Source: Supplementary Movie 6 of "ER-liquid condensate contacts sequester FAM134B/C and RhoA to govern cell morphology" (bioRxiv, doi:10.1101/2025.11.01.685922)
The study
The authors work with cultured mouse pancreatic ductal adenocarcinoma (PDAC) cells. They study FAM134B and FAM134C, receptors in the membrane of the endoplasmic reticulum, and PRKAR1A, a protein that binds cAMP, and test whether these proteins have a part in how cells respond to cAMP.

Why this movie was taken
It is one of a set of scratch wound assays comparing wild-type cells given solvent (DMSO) or forskolin, and knockout cells given forskolin. This one shows wild-type PDAC cells in 40 µM forskolin, a drug that raises cAMP inside cells. A cell layer was scratched in a straight line with a pipette tip, then kept in low-serum medium (1% FBS) with the drug; filming began about 1 h after the drug was added. Single panel, phase contrast, 4x objective, no fluorescent marker. The cell layer lies on the left and right, with the scratch between. One frame every 30 min; the printed clock runs from 00:00 to 22:30 h. Scale bar 100 µm.

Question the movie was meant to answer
How do wild-type cells at the wound edges behave, and what happens to the gap, over about 22 h in forskolin?

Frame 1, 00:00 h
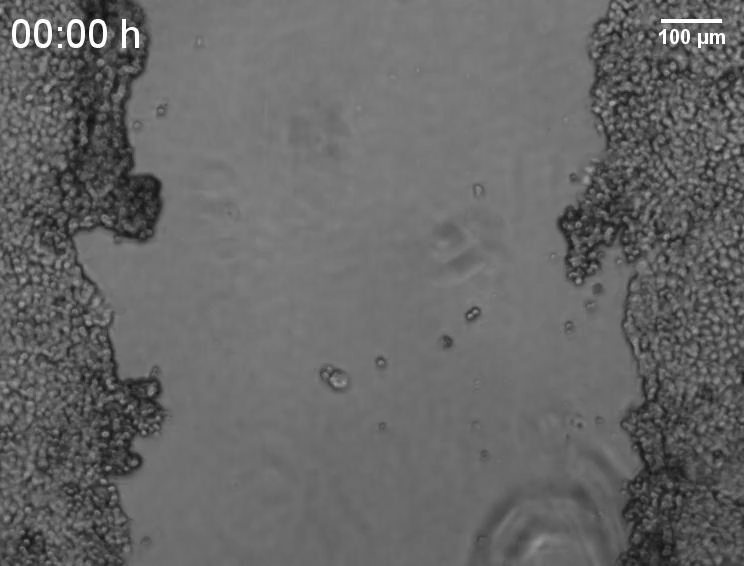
These mouse PDAC cells form a dense epithelial sheet, and the scratch has given the cells along two facing margins a free edge. In epithelial sheets generally, losing neighbours on one side lets edge cells polarise toward the open space. Rac-driven actin pushes out lamellipodia, integrins grip the substrate, and cell-cell junctions pass the pull to the rows behind, so the sheet advances as a unit; with little serum, closure relies more on migration than on division. Forskolin activates adenylyl cyclase, and the resulting cAMP binds PRKAR1A and frees the catalytic subunits of PKA, which can promote or restrain migration depending on cell type and on where the signal acts. The experiment asks which way it goes here, with the FAM134B/C and PRKAR1A knockouts as comparison.

About an hour into the drug, the wound is fresh and wide open, averaging roughly 740 µm across, from about 650 µm between the facing clumps to over 800 µm at the widest levels. Small, tightly packed cells fill both sheets, while dark, thick clumps along the margins are probably cells the pipette tip peeled back and piled up. Between clumps the edge is a smooth line of cells with no broad lamellipodia resolvable at 4x, so directed spreading has not visibly begun. A few rounded cells or fragments left in the gap are probably scratch remnants.

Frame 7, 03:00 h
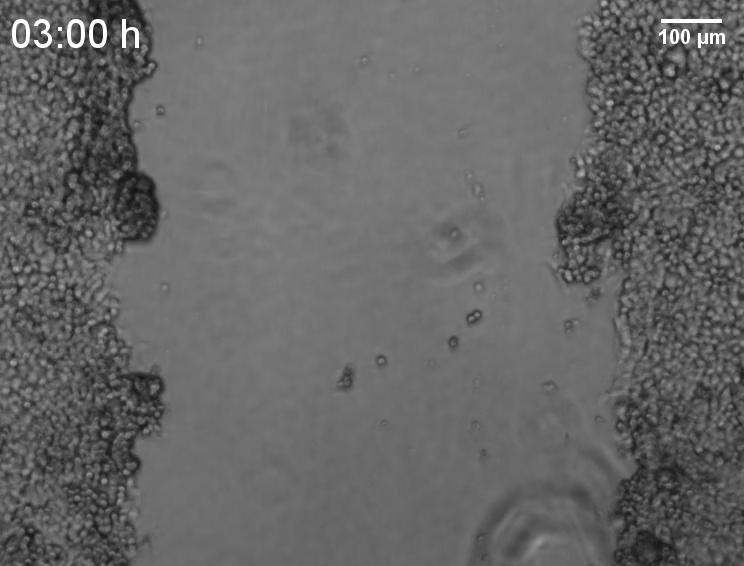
The edge cells have begun to spread onto the bare substrate, so forskolin has not blocked the first motile response, though advance is slow and uneven. The fastest gain is in the notch beneath the large clump on the left margin, where cells from two adjoining edges converge and fill about 75 µm in 3 h, mostly after 01:30. Straighter stretches move only about 10-20 µm. Concave edges often close faster in other epithelia, because neighbours converge and a contractile actomyosin cable can add pull; either could apply here. The formerly crisp edge is now faint and streaky in places, as expected if front cells flatten and extend thin lamellipodia.

The clumps round up and compact while their outer borders barely move, suggesting that cell-cell adhesion and cortical tension outweigh substrate grip there. In the gap, the larger rounded cell disappears from its pair, probably by dying or detaching, and none of the remnants spreads. Whether cAMP is slowing closure needs the DMSO comparison.

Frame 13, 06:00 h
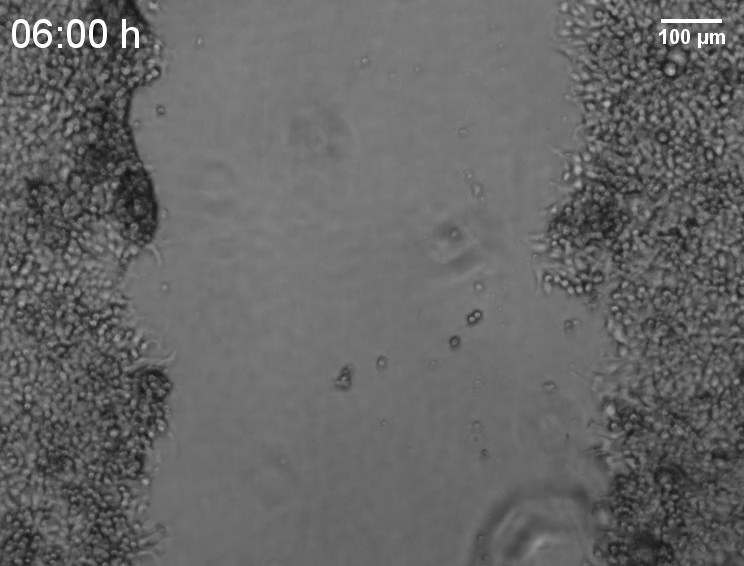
The edge cells have moved from first spreading to directed protrusion. Thin, curved lamellipodia now extend from both margins, and many front cells have elongated toward the gap, as expected when they polarise with actin assembly at the free side and traction behind it. The clearest case lies just above the lower clump on the left margin, where a broad, flat lamella appears by about 03:30 and persists as cell bodies follow. Most stretches gain about 15-40 µm, often with bodies advancing too, so the sheet is migrating rather than just stretching its front.

The notch beneath the large left clump has slowed sharply, so its early lead did not last, perhaps because convergence helps less as the pocket fills. That clump stays smooth and nearly still, with a protrusion emerging only at its base after about 05:00. The right clump instead loosens and sends cells outward, so compaction was not the fate of every clump; its cells probably regained substrate grip. The gap remains wide open.

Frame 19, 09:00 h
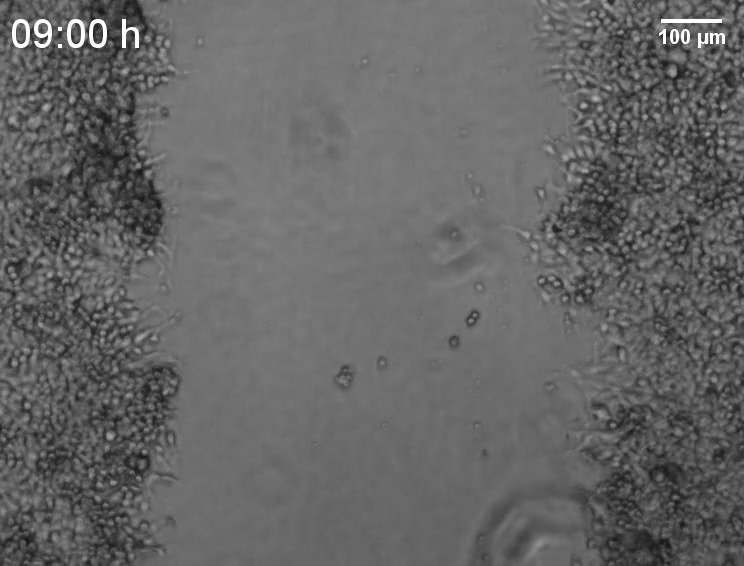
The migratory front has spread to the stretches that were lagging, including the smooth left clump. Short protrusions emerge from its free face around 07:00-07:30, and by 09:00 much of that face is frayed with thin processes, while its body looks less dark and shows individual cells. Its border gains only about 10 µm, so its cells have probably just begun to regain substrate grip and flatten; the tension inferred earlier delayed spreading rather than preventing it.

Below this clump, elongated cells fan into the gap. Their thin tips gain up to about 45 µm, nearly all of it by 07:30; after that the tips hold while the processes thicken and cell bodies line up behind them, so protrusion comes first and movement of the body lags. The right margin advances roughly 25-45 µm in its upper and lower stretches. At the right clump, cells project singly and one looks nearly detached, which suggests looser cohesion at the front, though thin contacts could be unresolved at 4x.

The gap remains roughly 600 µm wide at many levels. The isolated remnants stay rounded, so closure comes from the sheets.

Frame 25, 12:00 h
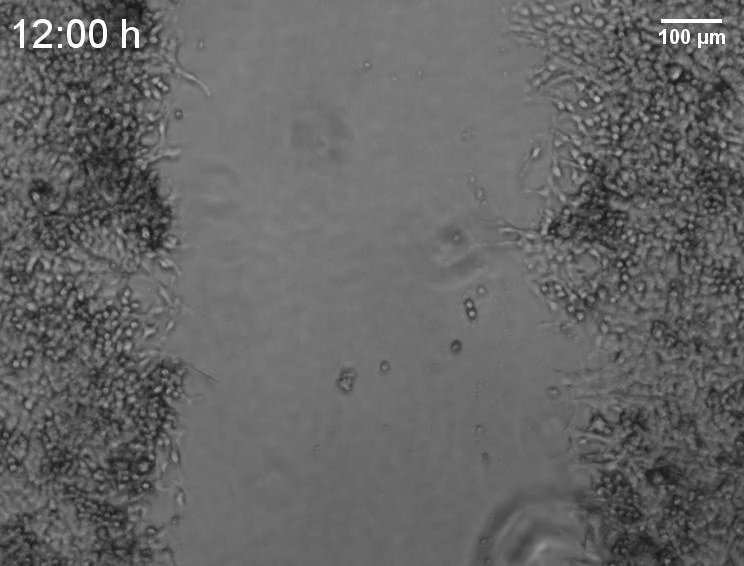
The front is changing from a fringe of protrusions into a loose band of elongated cells, consistent with weaker cohesion at the edge than in the rows behind. The upper right margin advances most, roughly 30-60 µm, and its cells spread apart with visible substrate between them. Just above the right clump, one cell ahead of the sheet points a process into the gap until 11:30, with faint strands that seem to reach back to its neighbours. By 12:00 it is a spindle whose process, about 40 µm long, lies ahead of it and along the margin, so it is probing and turning rather than towing itself free. Partial loosening of junctions, as in a partial EMT, could explain such cells, but so could lower density at a stretching front.

In the left notch, tips advance little while cell bodies move up to them, so spindle cells now line much of its mouth with open pockets behind. That favours cell crawling over an intact contractile cable. The left clump gains only about 15 µm; long, thin processes appear above and below it by 12:00.

The lower right margin barely moves, and a remnant doublet in the gap stretches briefly near 10:30, so its cells are probably alive. About 560-640 µm remains open, so closure continues slowly under forskolin.

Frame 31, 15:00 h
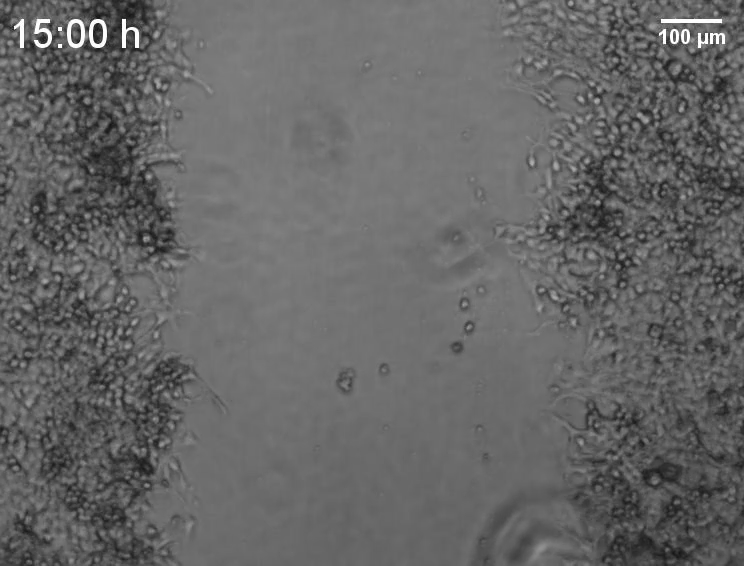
The front is now reorganising more than it is advancing: the gap narrows by only about 15 µm on average in these 3 h. At the left notch, spindle cells barely move outward but link into a thin strand across its mouth from about 14:00, and one becomes star-shaped with several processes, as if pulling in competing directions. The pocket behind stays open, which again fits individual crawling and stretching better than a closing cable. Below it, the long process swings about 50 µm along the margin with little outward gain, so it probes more than it pulls.

The spindle cell above the right clump turns around. It draws in the process that pointed ahead by about 14:30 and by 15:00 holds a branched one pointing the other way along the margin, while its body slides about 20 µm without gaining ground. In the clump, thin forked processes reach about 20 µm farther by 13:30, then pull back about 25 µm by 14:00 and leave a broader protrusion, so their tips probably lacked firm grip. The upper right front gains up to about 35 µm in places.

The remnant pair separates from about 12:30, its cells ending some 35 µm apart while the neighbouring remnants stay put; neither flattens, so they are probably alive but weakly attached. Roughly 500-620 µm remains open, so the cells stay motile while little of that motion becomes closure.

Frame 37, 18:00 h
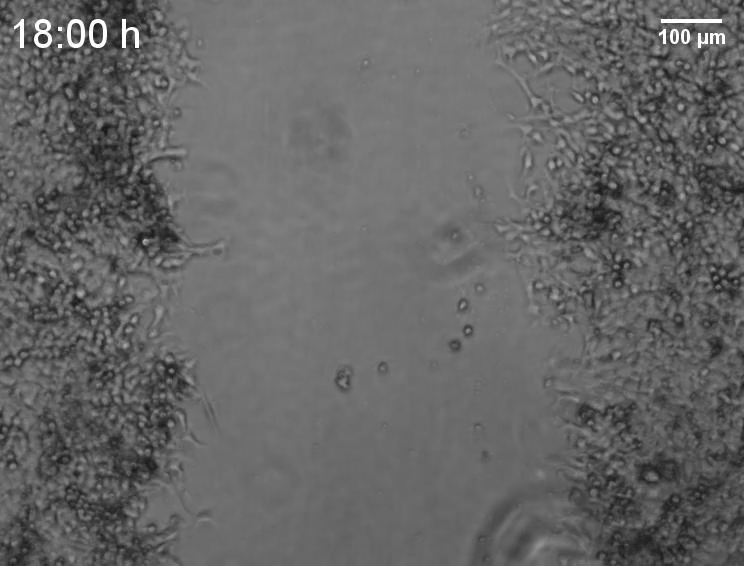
The front is now advancing through a few long-lived protrusions, while others retract or only change direction. At the base of the left clump, a process extends steadily by about 40 µm, thickens into a stalk and ends in a flared tip by 18:00, suggesting a tip that grips and spreads. The clump body barely follows, so protrusion is outrunning translocation.

In the notch, the star-shaped cell loses its outward process by about 17:30 and settles as a spindle along the margin, as if one pulling direction won. The long process below thins and swings back toward the sheet.

The upper right front gains roughly 15-40 µm, its cells forming a branched, open network, while the right clump's protrusion stalls. In other cells, cAMP-PKA signalling can restrain RhoA contractility and favour long, branched processes; that could operate here, but the DMSO comparison must decide. The closest tips are about 450 µm apart, but lagging levels remain 600 µm or more open.

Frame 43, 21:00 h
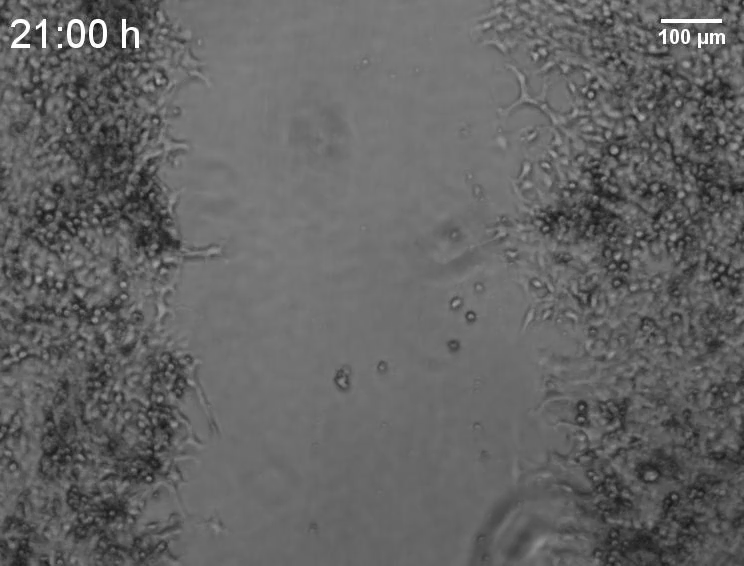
The upper right front is now pulling itself into a tensed network of cells rather than advancing as a sheet. Between about 19:00 and 20:30 a long spindle cell settles its base onto a neighbour's arched process, and the joined cells draw into smooth concave arcs around bare pockets. The spindle's outward process shortens by about 35 µm between 19:00 and 21:00, and an elongated front cell just below rounds up between 19:00 and 19:30. In other adherent cells, such arcs form under tension between adhesions, but on patterned substrates they can form even without myosin IIA (PMC8391736), so shape alone does not measure contractility. The retraction and rounding are better evidence that these cells still pull, which weakens my earlier suggestion of restrained RhoA contractility without excluding it.

The stalk at the base of the left clump has stopped, its flared tip holding the same place while the clump stays behind, so anchorage has not become translocation. The process lower on that margin thickens into a spindle lying along the edge, again with little outward gain.

The topmost right front still gains about 30 µm, and the lagging lower right margin adds longer thin processes. Of the separated remnants, one stretches to nearly 30 µm at 19:00 and shortens again by 19:30, while the other shifts about 25 µm; both are probably alive but poorly anchored. The closest tips are roughly 430 µm apart and lagging levels are near 600 µm, so closure remains slow.

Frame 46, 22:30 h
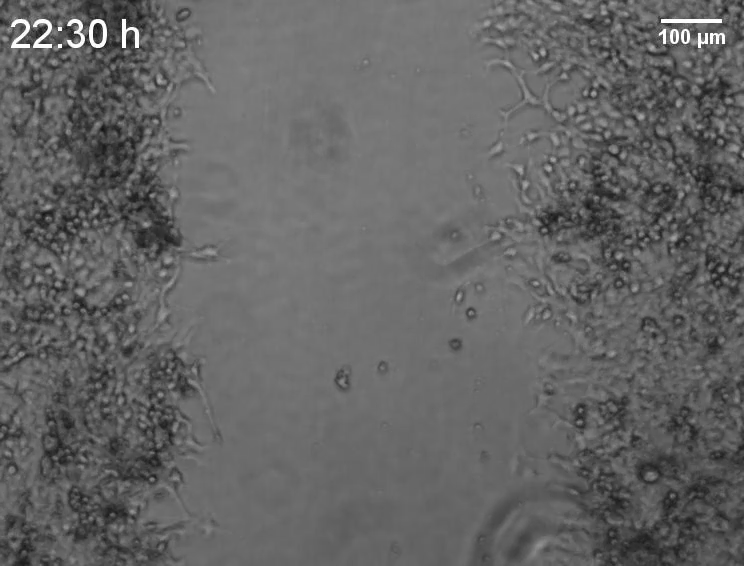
The front ends the movie still motile but mostly trading positions, with its cells renewing contacts and redistributing along the margin rather than filling the gap. In the upper right network the branched cells stay anchored and the concave arcs persist, consistent with sustained tension. Their shortened upper branch grows back out by about 40 µm by 22:00, so retraction there was one half of a cycle, not a lasting withdrawal. A lower branch reaches toward the cell that had rounded up; that cell slides about 15 µm along the edge and becomes a spindle again only at 22:30, so it had loosened its grip rather than died.

At the left clump's base the flared tip still holds its place, but the stalk thins near the clump and thickens toward the tip. Cell mass is probably shifting outward at last, which softens my earlier view that anchorage was not becoming translocation. In the notch a strand lengthens along the mouth, while the spindle below gains only about 15 µm, mostly parallel to the edge.

The gap now averages about 530 µm, down from about 740 µm, with about 430 µm between the closest tips and lagging levels near 600 µm. Wild-type cells in forskolin thus polarise and crawl without closing the wound. The DMSO wound is also open at this time, though narrower, so incomplete closure alone is not the mark of the drug.

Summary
Scratching frees these PDAC cells on one side, and the edge cells polarise and crawl into the space while still tied to the dense sheet behind. Forskolin should raise cAMP and activate PKA throughout, though the movie reports only behaviour. At 00:00 h the margins are compact and on average about 740 µm apart. By 03:00 h edge cells spread, fastest in the left notch, and by 06:00 h lamellipodia extend from both margins. By about 07:30 h even the smooth left clump sends out processes. By 12:00 h the front is a loose fringe of elongated cells with bare substrate between them, consistent with weaker cohesion. Narrowing then slows, from about 15 µm/h between 03:00 and 09:00 h to about 5 µm/h after 12:00 h, as many processes swing, reverse, retract or stall while a few persist, such as the stalk anchored from the left clump by 18:00 h. From about 19:30 h cells at the upper right front join into a branched network with concave arcs and retracting branches, suggesting tension. At 22:30 h the gap remains open.

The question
Wild-type cells in forskolin stay motile: they polarise, elongate and extend long processes, and both margins advance unevenly. The gap narrows by a little over a quarter but does not close, from about 740 to 530 µm on average; the closest facing points go from about 650 to 430 µm, and lagging levels remain near 600 µm. Tip distances overstate the advance of cell bodies. The frames at 00:00, 06:00, 12:00 and 22:30 h show this best. Measured the same way, the companion wounds narrow by about 40% in DMSO, 45-48% in the FAM134B/C knockout in forskolin and 36-38% in the PRKAR1A knockout in forskolin, and all are still open at 22:30 h. This order fits cAMP restraining wild-type cells through these proteins, and cAMP acting through PKA inhibits migration in other PDAC cells (PMC3898478). It is one field per condition, with different starting widths and lighting, so replicate wounds must decide.

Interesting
First, the upper right front becomes an open, branched network (18:00–22:30 h), in which one branch shortens by about 35 µm and grows back. This could reflect loosened junctions with retained contractility. The shape is clear, the cause uncertain, and smooth concave edges also form on the left margin in DMSO, so arcs alone are not a forskolin effect. That DMSO margin moves as a continuous edge, without this fringe of separate cells. Imaging E-cadherin and phospho-myosin, with ROCK or PKA inhibitors and a DMSO control, would test it.

Second, long processes often persist without cell bodies following, as at the left clump's stalk, suggesting that protrusion and rear translocation are poorly coupled. I am moderately confident, since the stalk's mass shifts outward only late. In other PDAC cells raised cAMP slows focal adhesion turnover and drives paxillin out of adhesions (PMC3898478), one candidate cause. Higher-magnification imaging of actin, paxillin and nuclei could locate the failing step.

Third, the sheets behind the front change from an even cobblestone at 00:00 h to a patchy mix of dark areas and rounded cells by 18:00–22:30 h. This could be cell piling, death or rounding for division, and focus may contribute, so my confidence is low. A nuclear label, a caspase reporter, phospho-histone H3 staining and confocal sections would separate these.

